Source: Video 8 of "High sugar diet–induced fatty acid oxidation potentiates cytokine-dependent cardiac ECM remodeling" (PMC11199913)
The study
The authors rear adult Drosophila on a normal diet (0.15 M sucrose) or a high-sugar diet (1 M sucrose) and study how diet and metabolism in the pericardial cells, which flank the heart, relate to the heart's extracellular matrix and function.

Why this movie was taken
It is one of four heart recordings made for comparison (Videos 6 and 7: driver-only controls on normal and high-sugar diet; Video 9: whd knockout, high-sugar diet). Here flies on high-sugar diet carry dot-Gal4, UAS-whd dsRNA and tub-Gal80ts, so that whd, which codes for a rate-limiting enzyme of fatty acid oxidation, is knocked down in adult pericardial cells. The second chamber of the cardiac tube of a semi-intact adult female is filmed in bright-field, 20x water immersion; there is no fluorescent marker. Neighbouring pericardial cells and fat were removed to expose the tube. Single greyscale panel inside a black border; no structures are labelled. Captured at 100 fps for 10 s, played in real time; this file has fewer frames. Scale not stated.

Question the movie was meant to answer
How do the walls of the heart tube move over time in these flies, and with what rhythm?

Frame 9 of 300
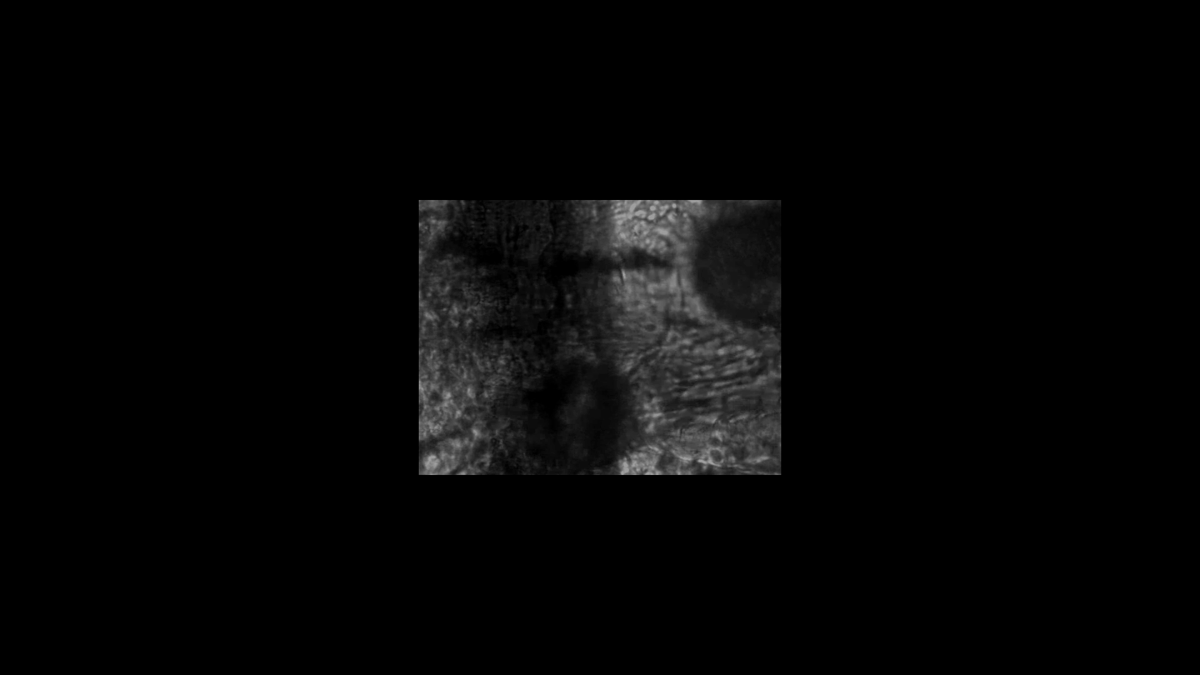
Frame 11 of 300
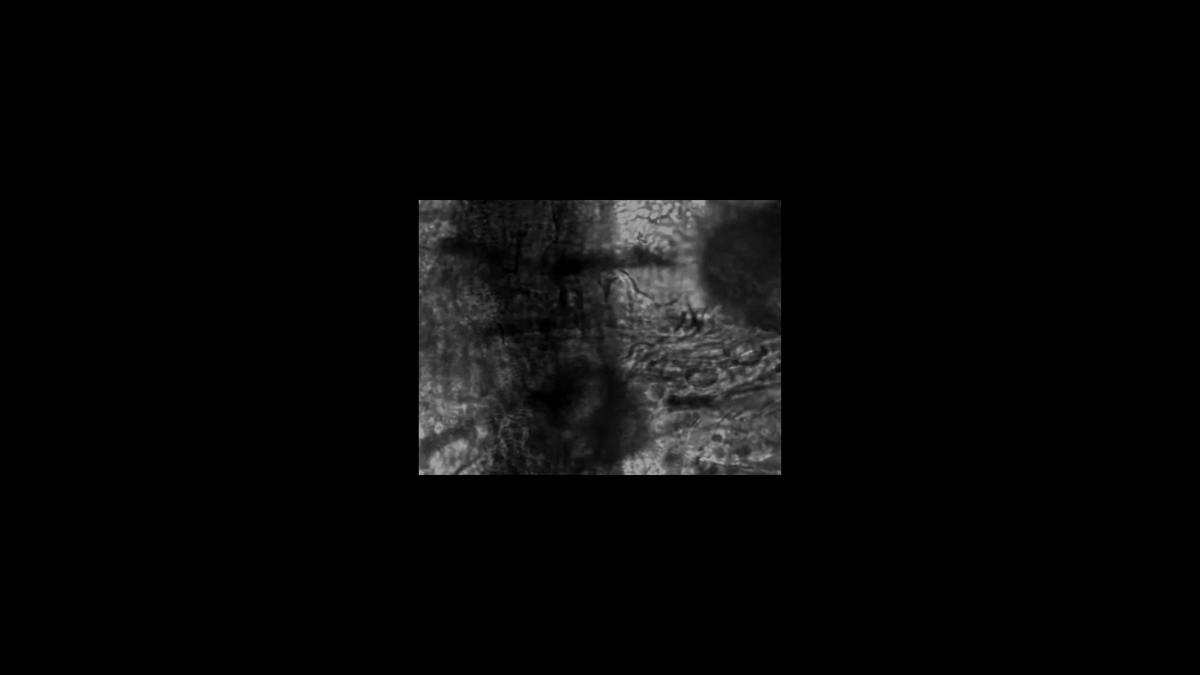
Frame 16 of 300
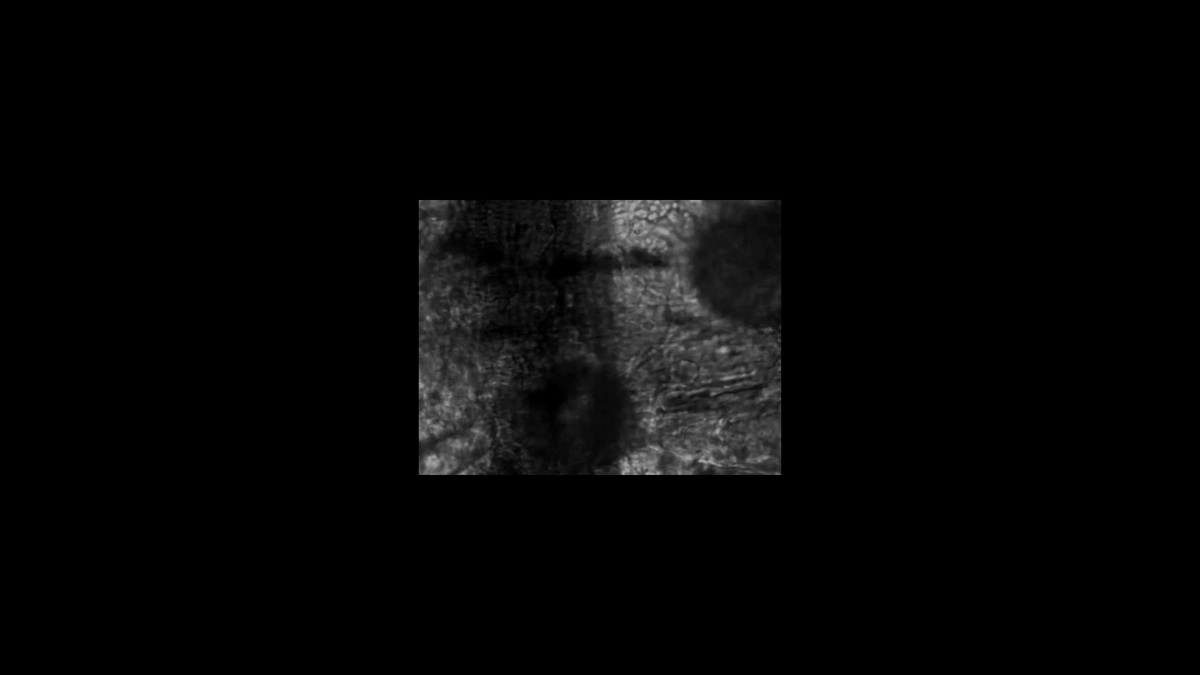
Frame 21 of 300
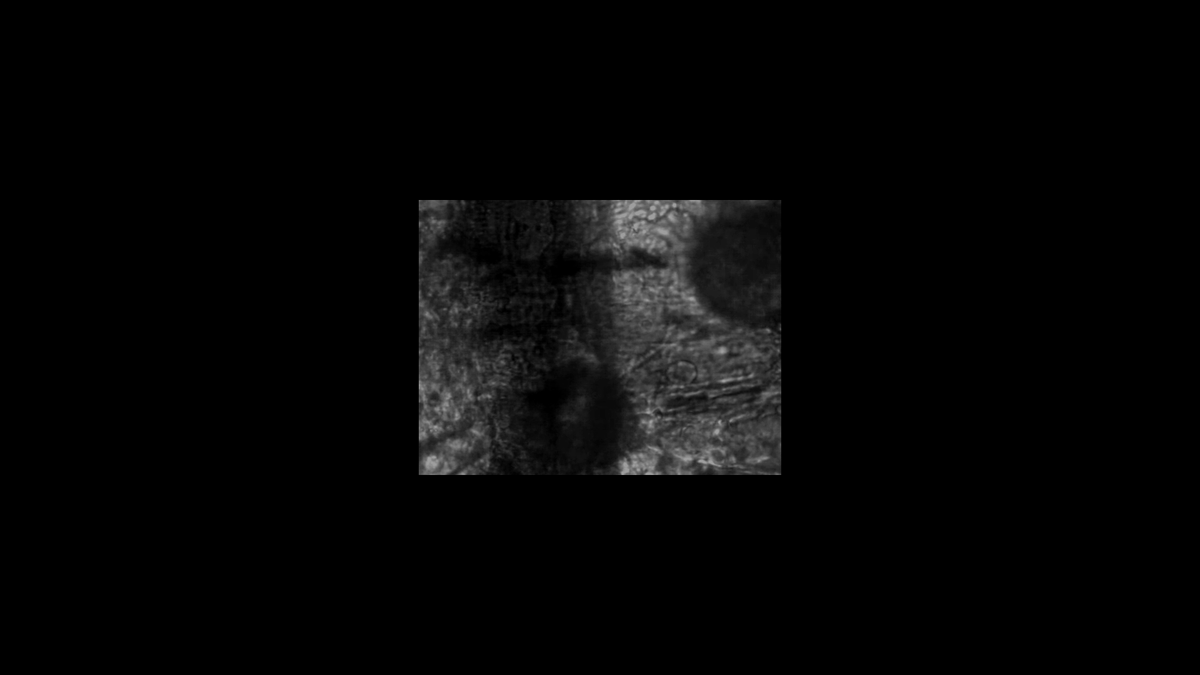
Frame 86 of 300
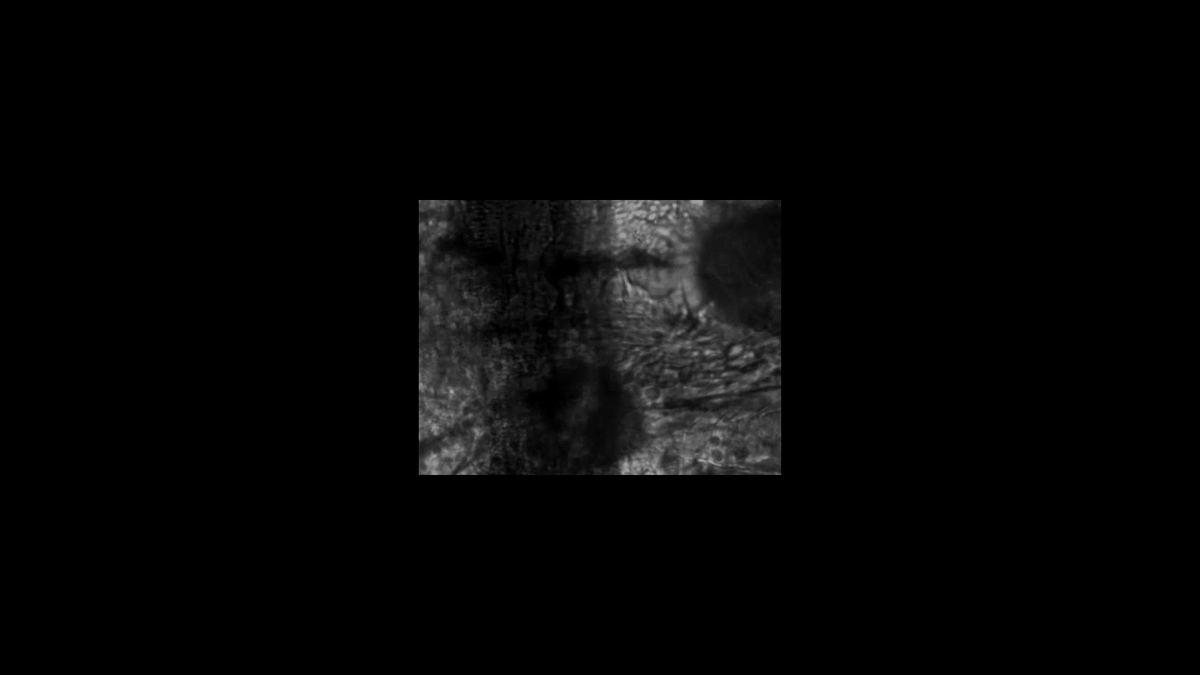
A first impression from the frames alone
Systoles fall into two duration classes, as if a contraction were one unit or two. Seen: in the kymograph the displaced periods look either narrow (beats from 9, 27, 46, 130, 170, 209, 273) or wide (64, 85, 107, 147, 187, 227, 249, 291), with few between. Intervals after narrow beats are 17 to 19 frames and after wide beats 21 to 24, with no overlap. Inference: contraction length may not vary smoothly. A wide systole may be two closely spaced activations fused mechanically, and a narrow one a single activation. This would be a hidden doublet rhythm that a beat counter scores as mild arrhythmia. A plateau potential that switches between two lengths is the main alternative. The class cannot be tied to whd knockdown or sugar from one fly.

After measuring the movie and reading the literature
Some fly heartbeats may be fused double beats
In one sugar-fed fly heart, 7 squeezes were short and 8 about 60% longer; in the upper tube 5 of the 8 long ones squeezed harder and 2 squeezed again before relaxing, as if two beats had run together, though the electrical cause was not recorded.

The cause was not tested: no voltage or calcium was recorded, the 100 fps originals are not available, and a simple mechanical test favoured one held contraction over two summed ones in 16 of 24 fits. What follows separates what is seen from what is inferred.

Seen. In this one sugar-fed, whd-knockdown fly, systoles fall into two lengths. Seven last 3.7-4.05 frames at half height, seven complete ones last 5.85-7.65, and an eighth long one is cut off by the end of the movie. Three tracks agree without overlap. Such a gap is unlikely from a single-peaked distribution (p 0.001-0.015, n=14). Onset intervals after short and long beats do not overlap either. The first reader's observation is correct.

Short beats are stereotyped. In the upper tube 5 of 8 long beats contract 19-36% further and 2 of 8 relax slightly and rise again; none of 7 short beats does either, and one long beat shows neither. The second rise is not clear in the lower windows, and excess amplitude is weaker there. The kymograph notch near frame 254 is a display effect of maximal displacement.

Other movies show that double contractions occur in these preparations. Video 4 has pairs with near-complete relaxation and one fused, notched systole among ordinary singles, and there the summed model wins 8 of 9 fits. Videos 2 and 7 also have notched or paired beats, and Video 9 has one. Video 6, the only normal-diet movie opened, is regular apart from one shallow notch. The two-length split itself repeats clearly only in Video 2, where the long beats may be the normal ones. So the effect is not specific to whd knockdown, and a link to sugar is untested.

Inferred. A second activation ~90-160 ms after the first, fused mechanically, is the best single account (about 60%). A switching plateau or an early afterdepolarization is the main rival (about 33%).

The paper gives arrhythmia index and per-fly mean systolic interval (Figs. 2, 7, S2, S4) and does not describe classes in the passages read. By its formula this heart scores 0.107, near its group mean, although 8 of 15 systoles are long. The nearest known work, PMC5459509, matched multi-peak action potentials to wall movements in ion-channel mutants and saw triggered potentials in old wild-type hearts. What remains is one new, modest case: a near-even mix of short and long systoles in one sugar-fed fly, best settled by counting systole types in the 100 fps originals across all groups.

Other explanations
1. One activation with a plateau that switches length, or an early afterdepolarization without a full second spike (~33%). For: held model better in 16/24 fits, including 8/8 in the round body and 6/8 in the lower mass. Against: second rise in 2/8 and 19-36% excess in 5/8 in the upper tube, 0/7 narrow. Restitution does not predict it: preceding diastole 13.8-16.4 (narrow) v 13.9-15.7 (wide).
2. Chance gap in a continuous distribution (~3%): p 0.001-0.015, n=14, one fly.
3. Other muscle moving the tissue (~3%): would not obviously delay the next beat, which is delayed after 7/7 complete wide beats.
4. Sampling or kymograph artefact (~1%): independent readouts agree.
Cause by whd knockdown: not supported; double contractions occur in HSD controls V2, V4, V7. Cause by sugar: untested (one ND movie opened).

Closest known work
PMC5459509 (opened) is nearest: hERG/seizure and KCNQ mutant fly hearts have multi-peak action potentials whose peaks match wall movements 1:1; old wild-type hearts show triggered potentials; sei averages 1.5 peaks per event. Same: more than one activation in one contraction event. Different: ion-channel mutants and age, electrically recorded. Left as new: a near-even single/long split of systoles in one sugar-fed fly, measured from motion only.
PMC3542070 (opened): HSD causes arrhythmia and, with age, fibrillation; longer systole in p38A mutants. No doublet analysis in the passages read.
PMC11199913 (source, opened): HSD raises mean systolic interval and arrhythmia index; no classes.
PMC12965717 (only its opening in search results): high-fat-diet arrhythmia in flies.

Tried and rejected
Summed v held template: held wins 16/24 here; summation wins 8/9 in Video 4 where pairs are visible; Video 2 fits need implausible amplitudes. Two-feature re-contraction claimed from 1D tracks: narrowed to the upper tube after 2D tracking. PC1 notch at 254: rejected. Restitution: rejected. Tube-edge tracker: too noisy. Integer-pixel patch grid: too coarse. whd-specific effect: rejected.

